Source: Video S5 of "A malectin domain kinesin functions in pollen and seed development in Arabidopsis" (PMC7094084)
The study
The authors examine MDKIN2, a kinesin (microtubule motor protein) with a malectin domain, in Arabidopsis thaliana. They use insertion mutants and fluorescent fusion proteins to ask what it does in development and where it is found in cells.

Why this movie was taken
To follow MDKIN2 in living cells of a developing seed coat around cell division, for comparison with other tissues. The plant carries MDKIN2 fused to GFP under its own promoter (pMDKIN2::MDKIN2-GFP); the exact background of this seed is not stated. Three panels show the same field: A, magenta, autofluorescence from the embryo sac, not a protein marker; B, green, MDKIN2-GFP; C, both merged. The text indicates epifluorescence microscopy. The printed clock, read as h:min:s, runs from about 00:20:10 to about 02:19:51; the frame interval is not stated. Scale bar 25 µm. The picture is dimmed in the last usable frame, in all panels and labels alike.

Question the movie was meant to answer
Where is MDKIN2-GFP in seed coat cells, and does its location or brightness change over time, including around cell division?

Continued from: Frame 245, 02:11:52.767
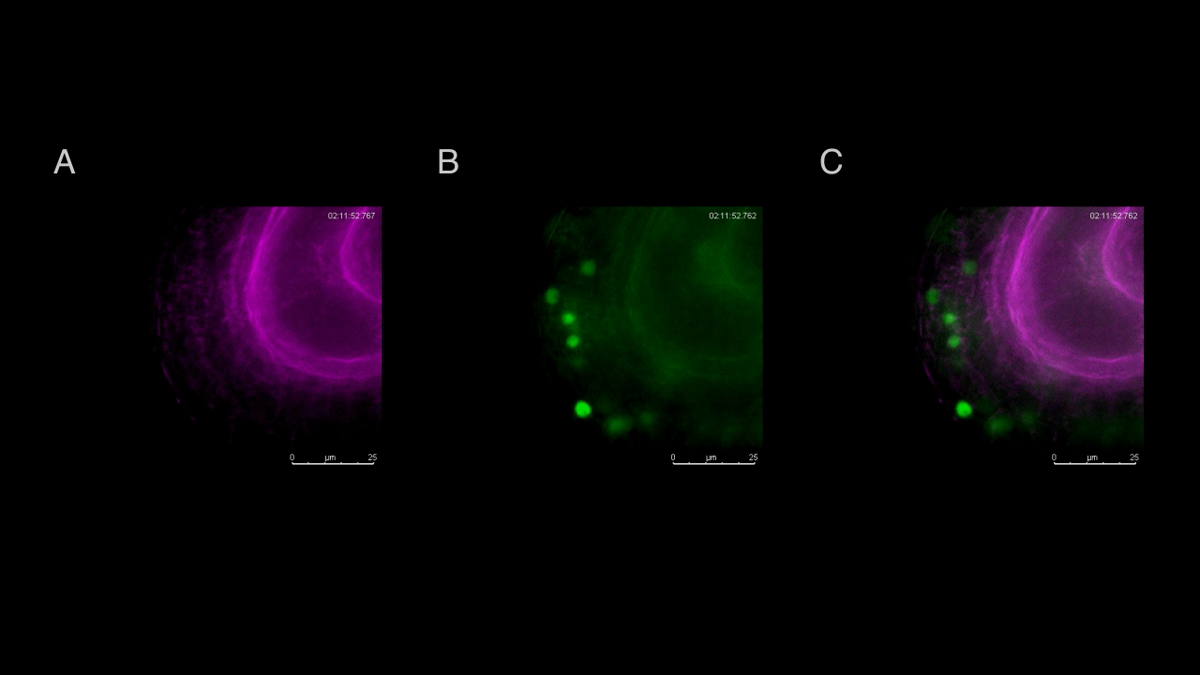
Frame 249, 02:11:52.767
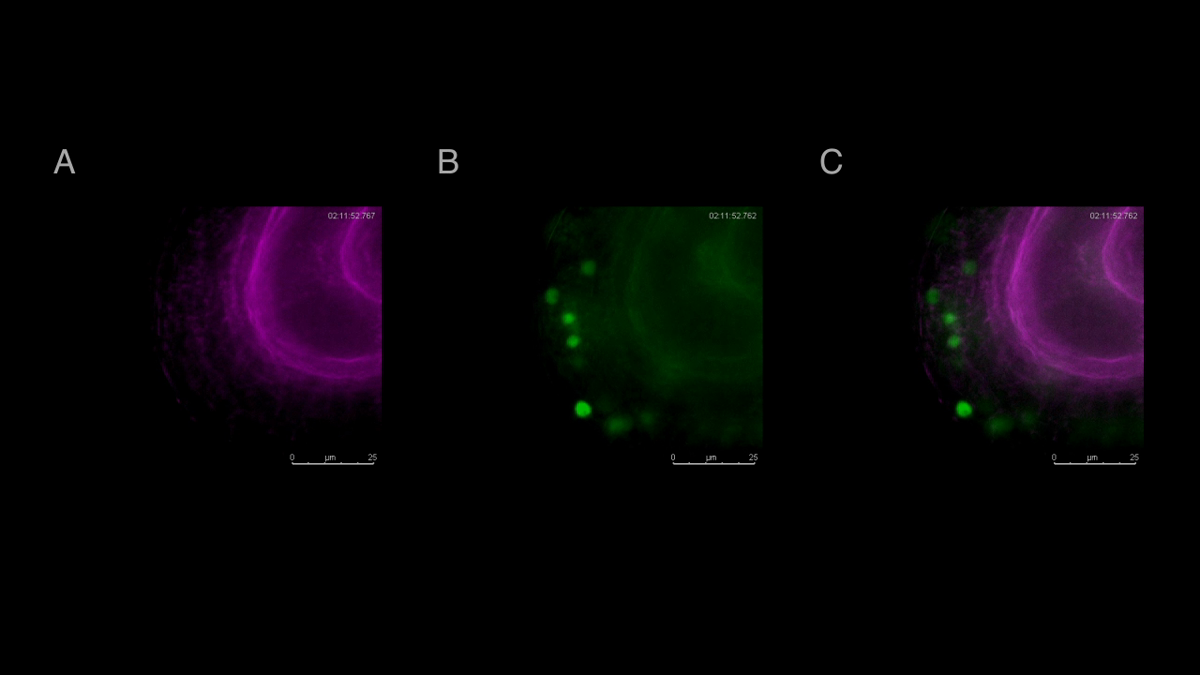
The seed coat shows nothing new, because the printed clock still reads 02:11:52 and this is the same held moment. MDKIN2-GFP stays in the two daughter nuclei, the undivided bright nucleus and their dimmer neighbours, with the same shapes and spacing. All of them, along with the embryo-sac autofluorescence and the lettering, dim together, so the picture is fading and MDKIN2 is not being lost.

The evidence therefore stands where it was. One cell's MDKIN2 probably moved from the nucleus to a spindle-like array, then to the phragmoplast midzone, and back into both daughter nuclei, while the bright nucleus that did not divide kept its nuclear signal and several dim neighbours gained some. This supports relocation tied to division, but it rests on one clearly followed cell without a DNA or microtubule marker. Whether MDKIN2 levels fall later in interphase is still untested.

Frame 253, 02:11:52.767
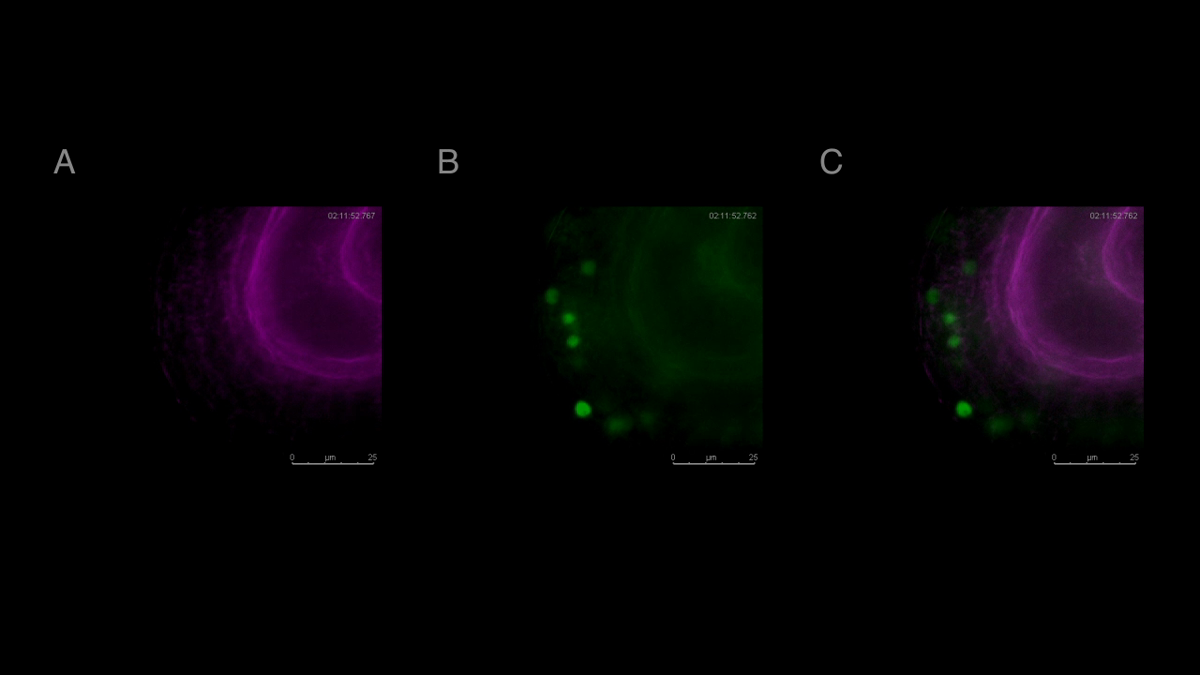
The seed coat shows no further biology here, because the printed clock still reads 02:11:52 and this is the same held moment. MDKIN2-GFP remains in the two daughter nuclei, the undivided bright nucleus and the dimmer neighbours, with unchanged shapes and spacing. Their signal drops together with the embryo-sac autofluorescence and the lettering, so the picture is fading and the dimming says nothing about MDKIN2 turnover.

The daughters' retention of MDKIN2 is therefore still known only for about 24–32 minutes after the last midzone signal, and later loss in interphase remains untested.

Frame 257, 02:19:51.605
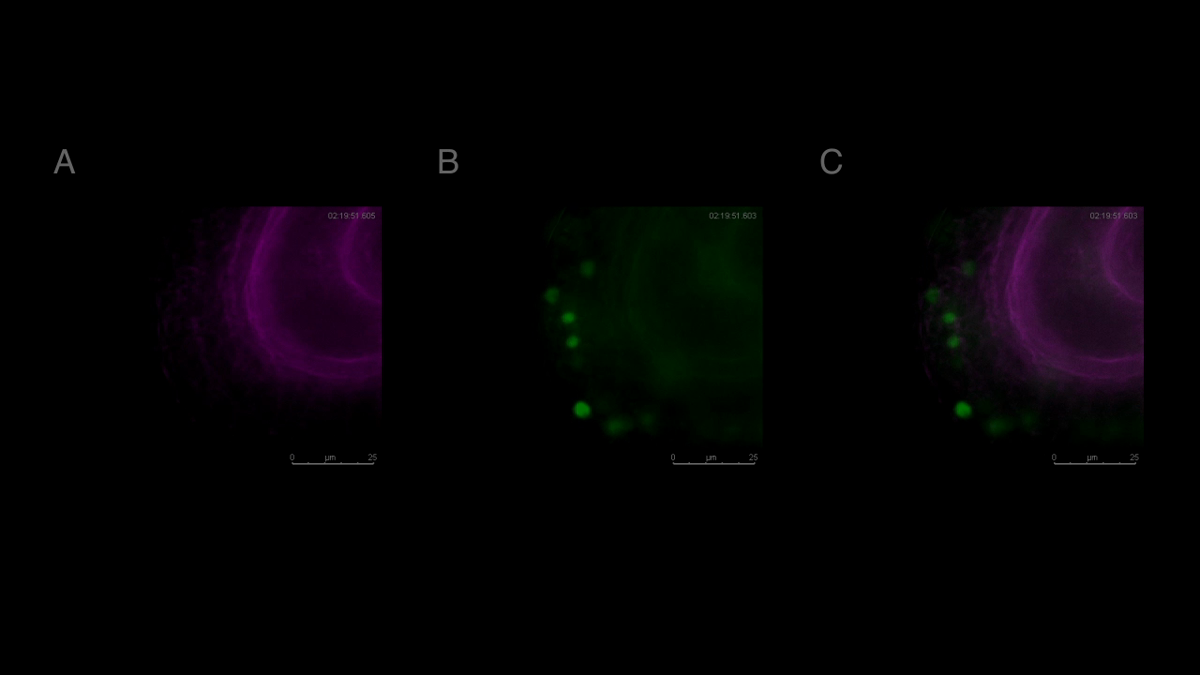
The two daughter cells still hold MDKIN2-GFP in compact, round nuclei eight minutes later, about 32–40 minutes after the last midzone signal. The whole picture is dimmed, so only comparison within the frame is useful: the daughters remain clearly brighter than their dim neighbours and keep roughly the same brightness relative to the undivided bright nucleus. The haze between them has weakened further, as expected if the last free MDKIN2 is entering the nuclei. Their centres have moved slightly farther apart, to about 7.5 µm, and no bar or streak has returned between them, as expected for cells settled in interphase.

The earlier presumed pair had lost more than half its peak signal at a similar interval after its central spot disappeared, so prompt loss of MDKIN2 is not a general rule after division here. A real difference between cells, a local focus change, or a mistaken identification of that pair may explain its fading.

The movie therefore best supports MDKIN2 cycling from nucleus to division apparatus and back, in one clearly followed cell. The undivided bright nucleus stayed nuclear throughout, so MDKIN2 relocation accompanies division, while later interphase loss remains untested.

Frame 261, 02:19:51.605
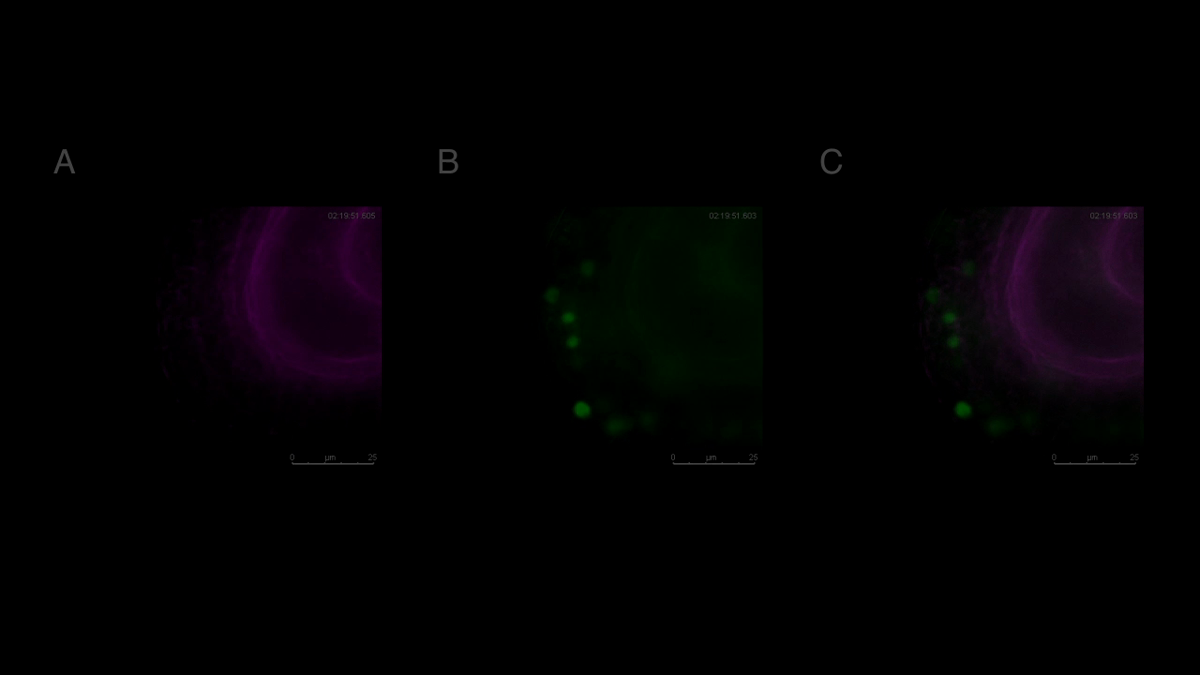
The seed coat has not moved on, because the printed clock still reads 02:19:51 and this is the same moment held on screen. MDKIN2-GFP remains in the two round daughter nuclei, the undivided bright nucleus and their dimmer neighbours, with unchanged shapes and spacing. The nuclei, the embryo-sac autofluorescence and the lettering all darken together, so the picture is fading and the dimming says nothing about MDKIN2 loss or bleaching.

The daughters are therefore still known to keep nuclear MDKIN2 for about 32–40 minutes after the last midzone signal. The conclusion also stands: in one clearly followed cell, MDKIN2 probably cycled from nucleus to spindle-like array, to phragmoplast midzone, and back to both daughter nuclei. Whether its level falls later in interphase lies beyond this recording.

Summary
MDKIN2, made from its own promoter, is held in the presumed nuclei of some outer seed coat cells. When one of these cells divides, the kinesin appears to move onto the division apparatus and then return to the daughter nuclei. At 0:20 two peripheral cells held bright, round MDKIN2-GFP bodies among dimmer neighbours. In one, the body swelled and weakened by 0:36, probably at nuclear envelope breakdown, and by 0:52 MDKIN2 lay in spindle-like streaks. By 1:08 it had gathered into a bar across the former streaks, probably the spindle midzone or young phragmoplast. The bar lengthened from about 4 to nearly 6 µm by 1:24, as a phragmoplast widening toward the parent walls would. Signal rose on both sides by 1:32, only edge remnants of the bar were left at 1:40, and two compact daughter nuclei stood out by 1:55. They kept MDKIN2 to 2:19, with the pair aligned along the cell layer. The cell's total signal was about the same or slightly higher at the end, so the protein was mainly redistributed. The other bright nucleus stayed round and bright throughout, and several dim interphase nuclei gained MDKIN2.

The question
The movie answers this largely for location. MDKIN2-GFP is nuclear-like in non-dividing cells (0:20), streaked and then concentrated in a midzone bar during division (0:52 to 1:32, clearest at 1:08), and nuclear-like again in both daughters (1:55, 2:11). The study's companion recordings support these readings in other cells: MDKIN2 is nuclear at preprophase, along the spindle at metaphase and, in petals, between the separated centromere sets. Brightness also changes between cells. The nuclei on the outer and far sides of the first cluster rise by roughly 75% over two hours while autofluorescence stays level, whereas an earlier presumed daughter pair fades. The undivided bright nucleus rises at least slightly, but its core saturates the display, and the final dimming affects the whole picture. The daughters keep their signal for about 32–40 minutes after the last midzone signal. Only one division is followed throughout, without DNA or microtubule markers here.

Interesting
First, the undivided bright cell kept strong nuclear MDKIN2 for two hours, and dimmer nuclei accumulated it without dividing. They may be moving through G2, or have left the cycle, so MDKIN2 abundance may not set when mitosis starts. The persistence and gain are clear; their cause is a guess. Longer imaging with S- and G2-phase reporters would test it.

Second, the bar lost MDKIN2 from its middle before its edges, most strongly retaining it toward the embryo sac, and flanking signal rose before it vanished. MDKIN2 may follow the phragmoplast's growing edge while some protein already re-enters nuclei. I am fairly sure of the overlap and of the edge remnants at 1:40, less sure of edge enrichment before 1:32. Confocal imaging with tubulin, histone and cell-plate markers, plus photoconvertible MDKIN2 to separate import from new synthesis, would test both.

Third, the earlier presumed daughter pair almost vanished by 1:08, while the later daughters kept MDKIN2. The spot between that pair at 0:20 resembles the edge remnant at 1:40, so they probably were daughters, and brightening neighbours argue against tissue-wide bleaching or focus drift. Post-division turnover may therefore differ between cells, but local focus change remains possible, so confidence is moderate to low. Z-stacks with a nuclear marker, with and without proteasome inhibition, would distinguish these.

